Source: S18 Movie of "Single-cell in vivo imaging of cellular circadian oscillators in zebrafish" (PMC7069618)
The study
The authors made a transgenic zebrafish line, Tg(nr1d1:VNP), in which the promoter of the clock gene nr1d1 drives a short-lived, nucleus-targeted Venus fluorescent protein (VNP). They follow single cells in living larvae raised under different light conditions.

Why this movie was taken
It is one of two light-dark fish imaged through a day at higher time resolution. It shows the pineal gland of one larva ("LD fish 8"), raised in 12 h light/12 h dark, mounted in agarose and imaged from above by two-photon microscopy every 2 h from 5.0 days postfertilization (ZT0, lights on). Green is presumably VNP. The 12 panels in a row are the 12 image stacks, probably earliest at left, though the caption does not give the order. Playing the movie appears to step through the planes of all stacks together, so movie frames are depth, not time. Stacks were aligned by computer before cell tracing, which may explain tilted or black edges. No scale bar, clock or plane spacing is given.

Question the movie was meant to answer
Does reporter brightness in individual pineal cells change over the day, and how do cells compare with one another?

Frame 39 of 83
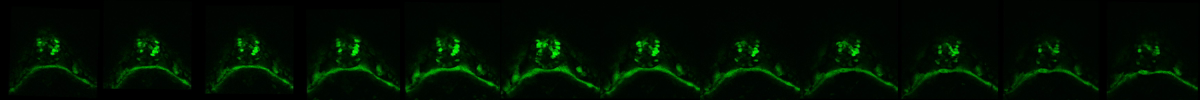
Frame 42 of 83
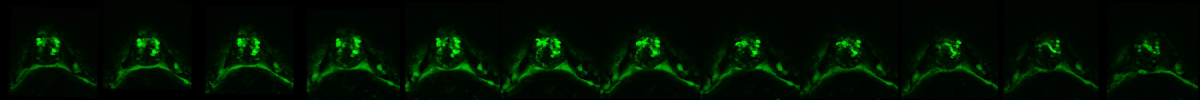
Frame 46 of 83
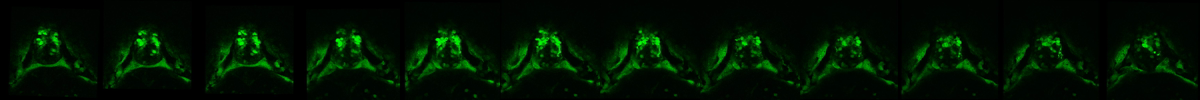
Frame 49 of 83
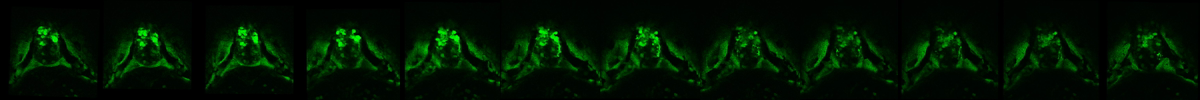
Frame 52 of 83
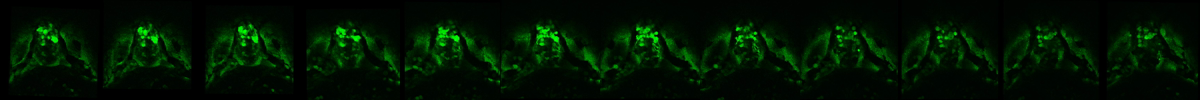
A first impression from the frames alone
Neighbouring pineal cells diverge strongly over the night: some lose nearly all reporter while others stay bright. The notes' full-depth measurements have one strong nucleus falling from about 230 to 40 by ZT18, while another nearby stays near 200 all day. The contact sheets agree: at ZT16-ZT22 a few compact nuclei stay bright in an otherwise dim organ. Uniform bleaching or light loss cannot selectively spare a cell beside one that collapses. Inference: the pineal may mix high-amplitude oscillating cells with cells whose nr1d1 promoter is nearly constant, later in phase or making longer-lasting VNP. Cells sharing the same light history would then carry different clock outputs.

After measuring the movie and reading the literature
Neighbouring pineal cells dim unequally at night
In one living zebrafish larva, most tracked pineal cells lost a quarter to a half of their clock-gene reporter light at night while 2 of 17 lost almost none, a spread the source paper already plots cell by cell and that clipped brightness may exaggerate.

The tests that would settle this, raw unclipped stacks, a second day and a cell-type label in the same fish, could not be run on this movie.

The zebrafish pineal contains photoreceptor cells with their own clocks. The first reader saw some nuclei nearly lose the nr1d1 reporter at night while others beside them stayed bright. I linked nuclei in three dimensions through the twelve stacks; 17 pineal nuclei were found at every time. Six of 17 keep 60% or less of their peak at night, nine keep 62-82%, and two do not fall between the compared times. The spread is about three times step-to-step scatter. All four fully linked neighbours of steady nucleus #58 dim. So unequal dimming is real in the displayed pixels.

The stronger wording fails. No securely linked nucleus loses nearly everything; the best match to the '230 to 40' cell may be a displaced nucleus. Of the two steady nuclei, one drops at the last time with a change of plane, leaving one of 17, and its core lies in the brightness pile-up. None of eight nuclei that never reach 240 is steady. The authors deny saturation; the movie cannot confirm it. Surrounding tissue also brightens and dims.

Other movies give weak support. In S17 the spread is barely above scatter before its last two stacks, which lose most nuclei. S3 shows mild variation and no collapse. A dark-raised fish has no median night fall, though its cells also vary.

The best explanation is a shared daily wave on unequal baselines. Brighter cells swing relatively less here (rho -0.79, n=17), even without cells that reach 240 (-0.88, n=8), and in S17 over ten stacks (-0.65, n=20). The trend is absent among the nine cells that reach 240, in S17's nine full tracks, and in S3. Cell type as the cause is an inference from other fish.

This is the paper's own result. Fig 4 plots every cell, including flat bright and steeply falling ones, with two baseline clusters and lower relative amplitude in the brighter one. Fig 5k counts 13 of 59 cells in this very fish as non-oscillating. Fig 3 links high baseline to rod-like cells. No phase difference between clusters was found.

A mix of baselines and amplitudes is therefore supported and published. Later phase is unsupported at population level, longer-lived reporter is untested, and different clock output is not shown. Only one adjacent steady nucleus is left as new, and it may be clipped.

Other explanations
1. Clipping flattens the brightest nuclei (about 60% as a contributor to the two steady cells, 10% as the whole cause). For: both steady nuclei reach at least 240 and #58 sits in the pile-up. Against: the authors say no cell saturated in 2-h imaging; the brightness trend holds in unclipped cells; seven other nuclei that reach 240 do fall (0.57-0.82). Decisive test, raw stacks: not available here.
2. Mislinking or deformation (about 50% for #41; less than 10% for all cells). For: shallower nucleus. Against: #58 moves at most 2 planes and 1 px per step; its four neighbours are linked at all times.
3. Depth-dependent light loss (about 10%). For: rho 0.43, p=0.04 in all 23 tracks. Against: rho 0.24, p=0.36 in the 17 pineal ones; #57 and #60 lie within one plane of #58.
4. Different phase (about 10%). For: #58 is highest at the last time. Against: paper's R=0.86 and no phase difference between clusters; one day cannot decide.
5. Longer-lived reporter in some cells (about 10%): not tested, cannot be tested here.

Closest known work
PMC7069618 (opened): same movie and fish; reports the unequal baselines and amplitudes and counts the non-oscillating cells. What is left as new is only that a steady and falling cells are adjacent, 1 instance. PMC4009245 (opened, matching passages): review; asynchronous single oscillators without entraining light, not amplitude under LD. PMC4978467 (not opened, search result): core promoters and circadian expression in mouse liver and fly; cited by the authors for a similar mean-amplitude relation.

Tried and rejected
Uniform dimming: rejected, spread about three times step scatter. Depth alone: rejected. Clipping as sole cause of the brightness trend: rejected, it holds in 8 unclipped cells. Lenient gap-filled tracking of 63 cells gave 0.31-1.47, with drifting links, so not used. #41 dropped, possibly mislinked; #51 (224 to 62-111) set aside, gap-filled. Dividing by lateral tissue leaves part of the median night fall (3.4-4.1 early, 2.7 late). First-pass correlations over 23 S18 tracks and 14 S17 tracks (rho -0.55 and -0.42, the latter p=0.14) included tissue outside the pineal and were replaced by a check.

